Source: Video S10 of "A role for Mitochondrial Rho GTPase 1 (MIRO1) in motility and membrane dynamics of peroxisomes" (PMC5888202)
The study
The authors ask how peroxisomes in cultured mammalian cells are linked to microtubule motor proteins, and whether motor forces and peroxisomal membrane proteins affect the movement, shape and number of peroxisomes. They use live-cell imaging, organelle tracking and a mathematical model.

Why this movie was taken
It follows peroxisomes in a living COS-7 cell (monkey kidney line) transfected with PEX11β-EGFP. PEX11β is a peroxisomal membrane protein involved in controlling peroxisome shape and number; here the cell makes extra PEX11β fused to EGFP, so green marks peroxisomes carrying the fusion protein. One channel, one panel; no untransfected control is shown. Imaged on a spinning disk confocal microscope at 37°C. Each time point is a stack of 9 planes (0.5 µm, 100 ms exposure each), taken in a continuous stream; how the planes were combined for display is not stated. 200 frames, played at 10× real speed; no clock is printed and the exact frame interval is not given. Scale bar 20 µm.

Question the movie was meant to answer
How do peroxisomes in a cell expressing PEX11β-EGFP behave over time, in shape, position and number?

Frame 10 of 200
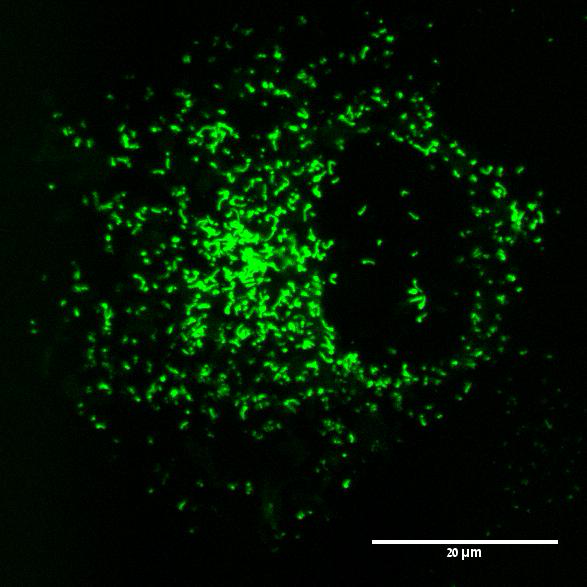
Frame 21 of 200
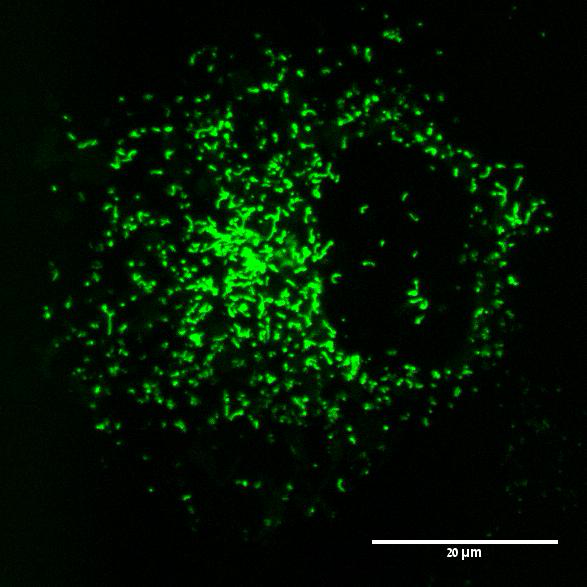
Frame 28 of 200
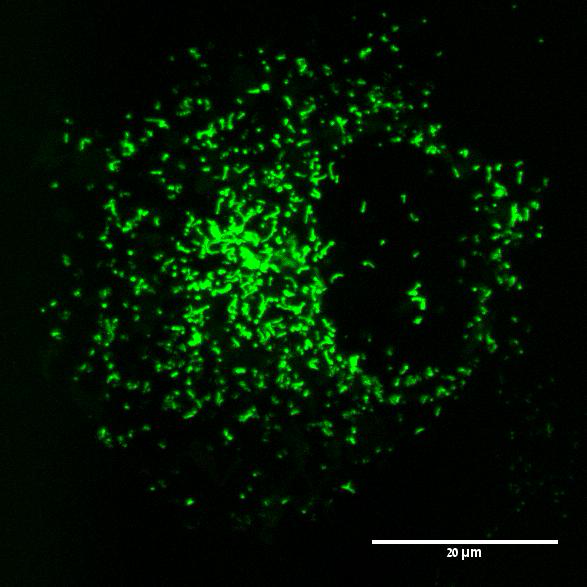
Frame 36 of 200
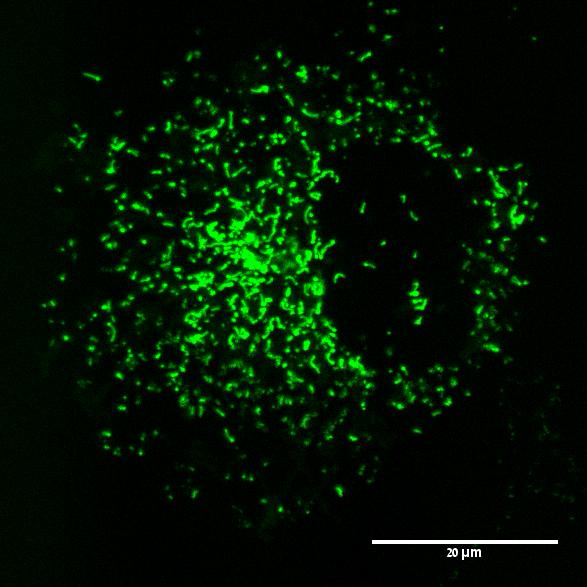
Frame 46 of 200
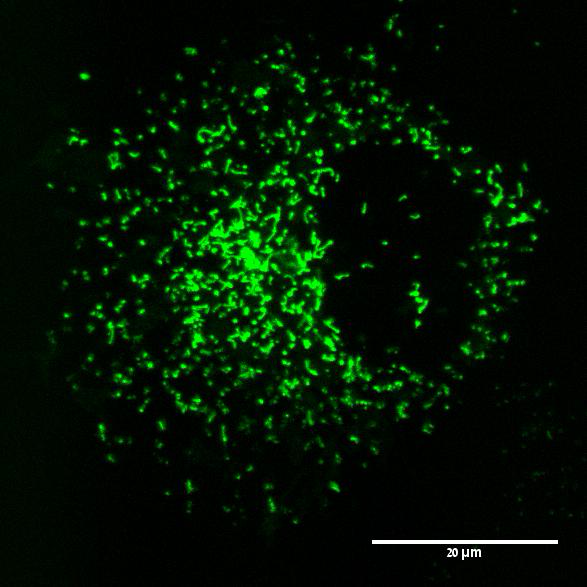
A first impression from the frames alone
A hazy patch beside the core, a few micrometres across, that peroxisomes border but mostly do not fill. Seen: a diffuse, dim patch lies on the nuclear side of the core. It is faint early and clearest around frames 109-131, when it looks like a roundish, partly hollow area ringed by peroxisomes. It stays in place while its neighbours rearrange, and the notes never explain it. Established: microtubules often converge near the nucleus, where the Golgi and late endosomes also gather. Inference: it could be PEX11β-EGFP in a non-peroxisomal membrane (ER, Golgi, or a degradative compartment taking up excess fusion protein), autofluorescence, or a stacked blur of out-of-focus peroxisomes around a bulky organelle. If it is the centrosome or Golgi region, the true focus of the peroxisome array is this gap and not the brightest clump.

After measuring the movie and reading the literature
Stable dim green patch beside the peroxisome cluster
In the one cell filmed making extra PEX11β-EGFP, a dim green patch about 2.5 micrometres across persists between the peroxisome cluster and the nucleus, brighter than most comparable gaps between peroxisomes, but this single-colour movie cannot say what it is.

The tests that would identify this patch (single z-planes, organelle markers, an untransfected cell, more cells) cannot be run on these files. What follows concerns one patch in the one PEX11β-EGFP cell filmed.

Seen: peroxisomes crowd on one side of the nucleus, and between the crowd and the nuclear edge lies a dim patch. With peroxisomes and their edges masked, it is about two to three times brighter than equally crowded gaps in 10 of 10 time blocks. Haze stays at this site throughout, covering about 5 µm2, although the measuring window limits how well size and movement are known.

The first reader's time course is not confirmed. The level is flat, 53-61 grey units, to frame 120, then 42-46. The patch seems to appear around frames 109-131 because peroxisomes over its centre leave: they cover 71% of the central area at first and none in frames 101-132. The surrounding ring is modest then and unremarkable early; the hollow look is only suggestive. Nor is the haze unique: narrow gaps inside the bright clump show equal excess, and the cell's brightest gap discs lie elsewhere.

Untested: what it is. Glow from isolated peroxisomes over the nucleus dies within about 0.4 µm, and a model built on it predicts a quarter of the patch's light. That leans toward a weakly labelled membrane structure, about 45%. Against this, the model fits poorly and under-predicts the rest of the core, pattern persistence fails to separate the patch from two of six control gaps, and the haze drops around frame 120 as if material left. Defocused or unresolved peroxisomes are almost as likely, about 40%. Autofluorescence is less likely: the patch dims in parallel with the peroxisomes, and 0 of 5 other cells showed one by eye, but those cells carry other markers and are not proper controls.

The idea that the gap is the true focus of the array is not supported: peroxisome cover and brightness peak 4.2 µm away, and orientation could not locate any centre. A centrosome or Golgi in the patch remains untested.

The paper uses this movie for protrusions, movement and division. I found no mention of the patch, and it cannot be made out in Fig 5B, the same cell. The nearest paper opened, PMC3538539, describes tubular PEX11β accumulations in COS-7, which do not match. All that is left as new is an unexplained dim patch in one cell, of low interest.

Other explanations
1. Defocused or unresolved peroxisomes above or below, perhaps around a bulky organelle: about 40%. For: the patch lies in the crowded core; similar haze among the brightest peroxisomes; haze keeps the same ratio to peroxisome brightness at start and end (0.31); it drops by about a fifth around frame 120 while peroxisomes lose 3%, as if material left. Against: 4-fold over modelled glow. Pattern autocorrelation is undecided: 0.46 at lag 32 in the patch, 0.44 and 0.74 in two of six control gaps.
2. Autofluorescence, such as lysosomal pigment: about 10%. Against, weakly: it dims in parallel with the GFP peroxisomes; no patch in 0 of 5 other cells by eye. No untransfected cell exists, so untested.
3. Compression, drift or display artefact: below 5%. It persists in 10 of 10 blocks and is not block-shaped.
4. The patch is the true focus of the array: not supported. Occupancy peaks at y 262, x 250 (0.45) and intensity at y 261, x 250, 4.2 µm from the patch, where occupancy is 0.30. Orientation of 1,520 elongated-object detections could not place a centre (bootstrap sd 70-73 px; radial score 0.077 at patch, 0.071 at clump, random maximum 0.068). A centrosome or Golgi at the patch is untested.

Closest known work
Nearest, PMC3538539 (opened by keyword): C-terminal Pex11pβ-YFP in COS-7 makes tubular pre-peroxisomal accumulations and blocks their division. Same: cell line and a tagged version of the protein. Differs: tubules, not one dim persistent patch.
PMC9377713 (opened by keyword): PEX11β goes to mitochondria in PEX19-deficient cells lacking peroxisomes. Same: PEX11β can enter another membrane. Differs: organelle, and no peroxisomes present.
PMC4172262 (opened by keyword): discusses the ER route as a possible overflow for over-expressed PEX3 and PMP34. Same: excess peroxisomal membrane protein. Differs: other proteins; no patch.
PMC4113106 (not opened; abstract): centrosome-Golgi arrangement, context only.
What is left as new: only the description of one dim patch in one cell, identity unknown.

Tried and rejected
Local-percentile floor map: dominated by peroxisomes, did not isolate the patch. Orientation search for a microtubule focus: uninformative. Spatial-pattern autocorrelation: did not separate the patch from all controls. Glow model: partial help, R2 0.17. Brightest-gap scan: picked other sites in S10. Looser gap mask suggested a 29% fade, not kept because the strict mask gives a plateau then a drop. Searches on peroxisomes at the microtubule-organizing centre and on autofluorescence returned nothing closer.

